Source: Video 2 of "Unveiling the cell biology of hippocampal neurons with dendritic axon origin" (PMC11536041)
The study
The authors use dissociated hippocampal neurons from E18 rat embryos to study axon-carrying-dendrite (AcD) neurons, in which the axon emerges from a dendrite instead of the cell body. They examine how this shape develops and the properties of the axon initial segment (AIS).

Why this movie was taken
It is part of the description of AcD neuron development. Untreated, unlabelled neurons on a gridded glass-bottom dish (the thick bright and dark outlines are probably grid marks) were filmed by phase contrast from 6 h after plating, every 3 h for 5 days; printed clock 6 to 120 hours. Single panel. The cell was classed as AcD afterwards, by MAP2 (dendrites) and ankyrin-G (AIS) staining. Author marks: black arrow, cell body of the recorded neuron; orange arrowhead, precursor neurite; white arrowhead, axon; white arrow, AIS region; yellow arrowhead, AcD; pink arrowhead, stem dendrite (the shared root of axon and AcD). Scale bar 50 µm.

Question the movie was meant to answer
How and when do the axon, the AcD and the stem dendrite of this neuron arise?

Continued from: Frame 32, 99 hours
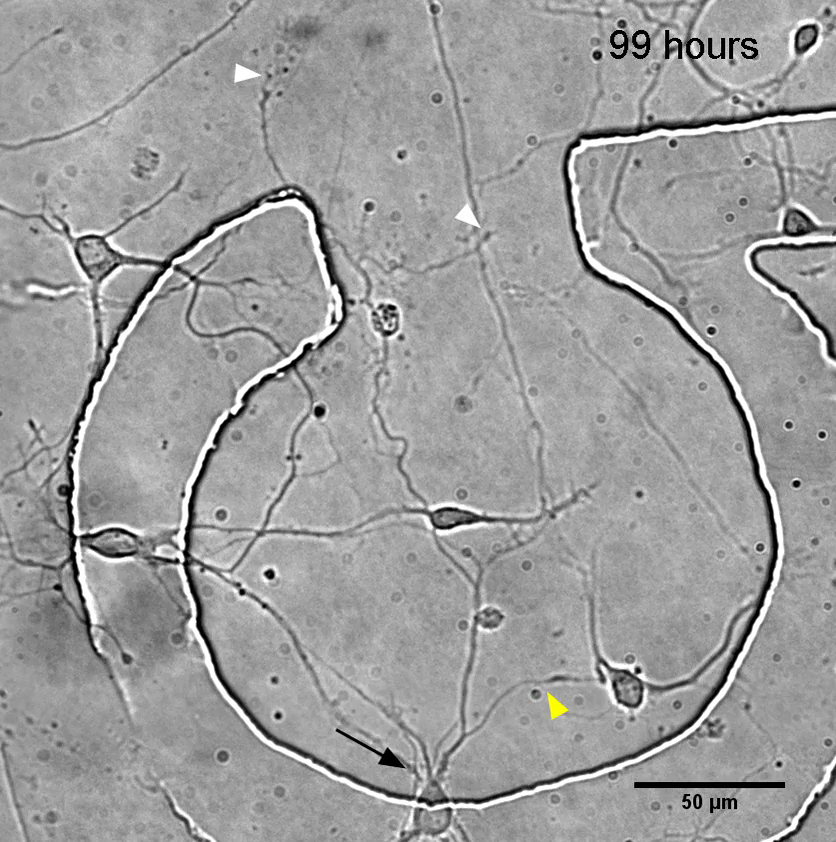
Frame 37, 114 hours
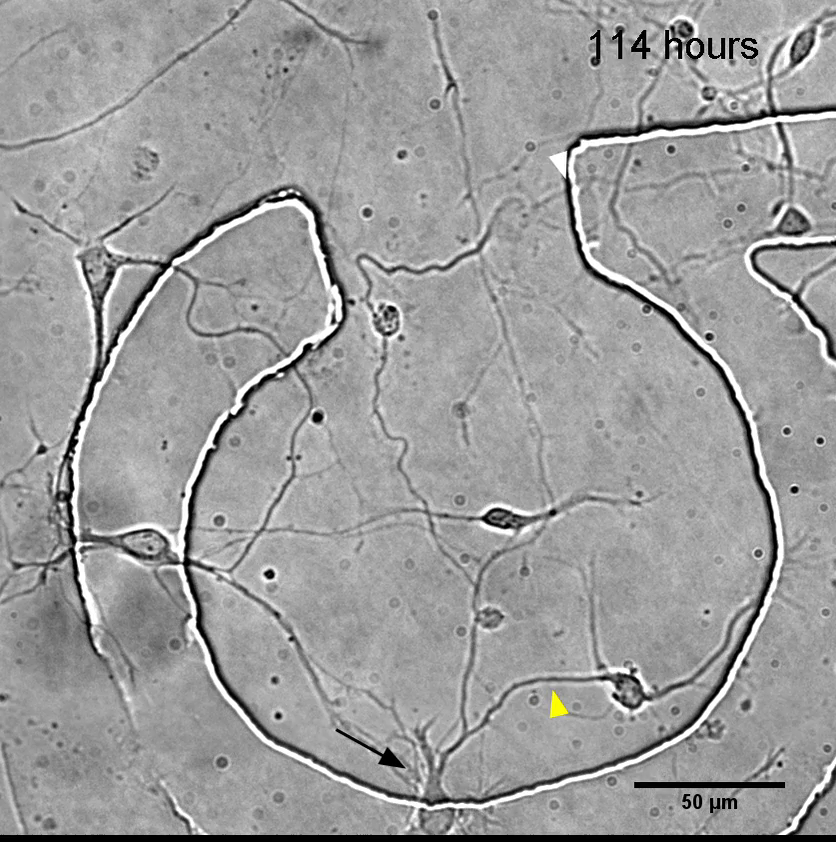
The recorded neuron moves its axon growth into the collateral and builds its most robust AcD so far. The collateral first retreats from the foreign process at 102 hours, while the older branch briefly reaches the field's edge again. By 105 the collateral has grown back and crossed the foreign process, and by 108 it is much thicker, whereas the older branch fades to faint beads and is gone by 111. The two branches thus swap roles rather than growing together. The splayed growth cone then reaches the next grid mark by 114, about 40 µm past the crossing. Microtubules and transport have probably been redirected into this branch.

The contact at 99 hours did not hold: the AcD shrinks to about 20 µm by 105, then thickens, and by 111 one continuous strand more than 50 µm long joins it to the right neighbour's soma. A better-filled microtubule core could explain the thickening, but the neighbour's own process lies in the far part of that strand, so the AcD's share of its length is uncertain.

The left-facing neurite has let go of the left neighbour by 102 hours and ends in a splayed tip, so that tether is lost for a time; a thin bridge returns by 111. The stem looks sturdier, and short splayed neurites sprout beside it.

The right neighbour's soma turns granular, possibly from stress. The bipolar neuron's soma shuttles back and forth, so its translocation is reversible.

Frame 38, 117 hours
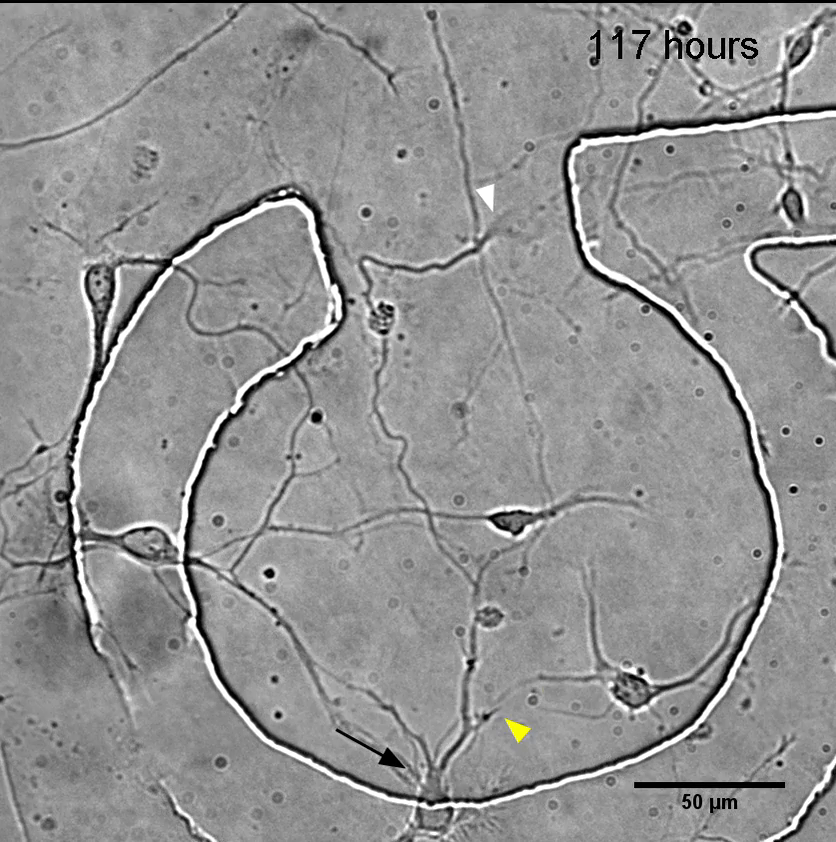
The recorded neuron pulls back both axon and AcD within three hours. The collateral's growth cone leaves the grid mark, and the axon now ends only some 5-10 µm beyond the crossing, a loss of roughly 30 µm, with faint threads left ahead of it. The AcD shrinks to about 10 µm, joined by only a faint thread to a process of the right neighbour. That process is still about 25 µm long, so much of the continuous strand seen at 114 hours belonged to that cell. Dark swellings now sit on the proximal axon and at the shortened AcD, probably material drawn back from the tips.

The short neurites beside the stem also largely disappear, while the stem and proximal axon stay sturdy, so the loss is mainly distal. As at 84 hours, this fits a cell-wide rise in contractility or weaker tip adhesion. The upper-left neuron also thins its upper processes and narrows its soma, so a shared disturbance in the dish is possible.

The right neighbour keeps its processes, which weakens my stress reading.

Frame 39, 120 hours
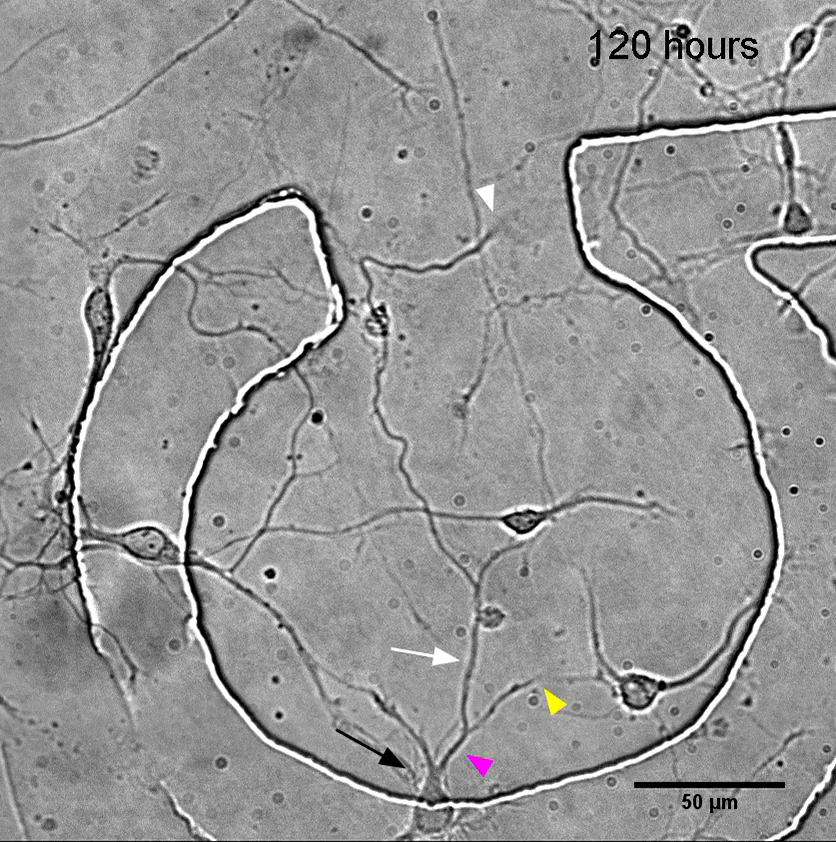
The recorded neuron ends the film with its AcD rebuilt and its axon tip at a standstill. The AcD regrows from about 10 to nearly 30 µm beyond the fork, with an uneven, tapering shaft, probably as microtubules re-enter the surviving base. The right neighbour's facing process thins to a faint thread, so the new thickness belongs mostly to the recorded cell. The axon makes no clear advance past the crossing, so recovery is arm-specific even though the retraction was shared.

The stem and proximal axon remain sturdy, and the thin strand beside the stem, first seen at 87 hours, is still there. The authors mark the AIS on the axon a little over 20 µm past the fork, a position based on later ankyrin-G staining, since phase contrast cannot show when it assembled.

In this cell, one precursor neurite forked by 18 hours: its base became the stem, its distal part the axon, and its side branch the AcD, rebuilt repeatedly at that site. The layout thus came early, whereas the AcD's length was still fluctuating on day five.

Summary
Dissociated hippocampal neurons must rebuild their polarity alone, typically using actin-driven growth cones and microtubule-stabilised shafts. In this cell, one short precursor neurite at 6 hours lengthened, bent and put out a side branch by 18 hours. The distal shaft, later classed as axon, then outgrew the branch. It stalled from 27 to 36 hours, while another neurite briefly lengthened to nearly 40 µm, then surged to about 90 µm beyond the bend by 42 and reached about 140 µm by 60.

Meanwhile the side branch, the AcD, shrank to a stub by 36 hours. It regrew briefly at 69 and again from 75, but repeatedly lost length. Axon and AcD shortened together by 84 and 117 hours and recovered to different degrees. From 93 hours a collateral near the dead cell competed with the older axon branch, and replaced it by 108-111.

By 120 hours the stem and proximal axon were sturdy and the AcD reached nearly 30 µm, whereas the axon tip had not recovered. The soma also shifted back and forth by about 5 µm, altering stem length.

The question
The movie answers the morphological question clearly for this one cell, and the molecular question only partly. One precursor neurite (6 hours) gave rise to all three parts. A collateral behind its tip made the AcD by 18 hours, the distal shaft became the axon, and the shared base became the stem. The axon's dominance is evident by 42 hours. The AcD was nearly lost then and at 72, but was rebuilt at the same site (75, 99, 120). The authors' companion film shows other AcD neurons forming the axon as the collateral, or both arms by bifurcation, so this route is one of several.

Identity rests on later MAP2 and ankyrin-G staining, so the frames cannot date axon specification or AIS assembly. Three-hour sampling and neighbour contacts blur branch initiation and AcD length, and a thin strand beside the stem from 87 hours remains unidentified.

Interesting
1. The AcD regrew at the same bend after each collapse. The site may retain microtubules, septins or membrane-trafficking machinery that favours branching; axon branch sites in other neurons concentrate organelles (PMC8916118). I am fairly sure of the recurrence, but the mechanism is a guess. Imaging EB3, septin 7 and actin, then laser-cutting the branch, would test it.

2. Axon and AcD retracted together by 84 and 117 hours, which argues against simple competition between arms. In other hippocampal neurons a stimulated axon raises RhoA activity in the soma and makes the other neurites retract while it grows (PMC5484694), which would not explain loss of the axon too. A cell-wide rise in contractility or a disturbance in the dish could. Confidence is moderate to low, with only two episodes. Faster imaging of many cells, RhoA activity sensors and myosin II inhibition would separate these causes.

3. The soma moved about 5 µm toward the fork by 90 hours, while its left-facing neurite was pulled straight between it and a neighbour, and back by 99 as that neurite thinned. The stem went from about 17 to 12 and back to about 16 µm. Soma position, and perhaps tension in another neurite, might therefore help set how far the axon origin lies from the soma. The movement is fairly clear though small, its cause and consequence speculative. Cutting such a neurite while tracking soma, fork and live AIS label, with dynein or myosin II perturbed, would test this.

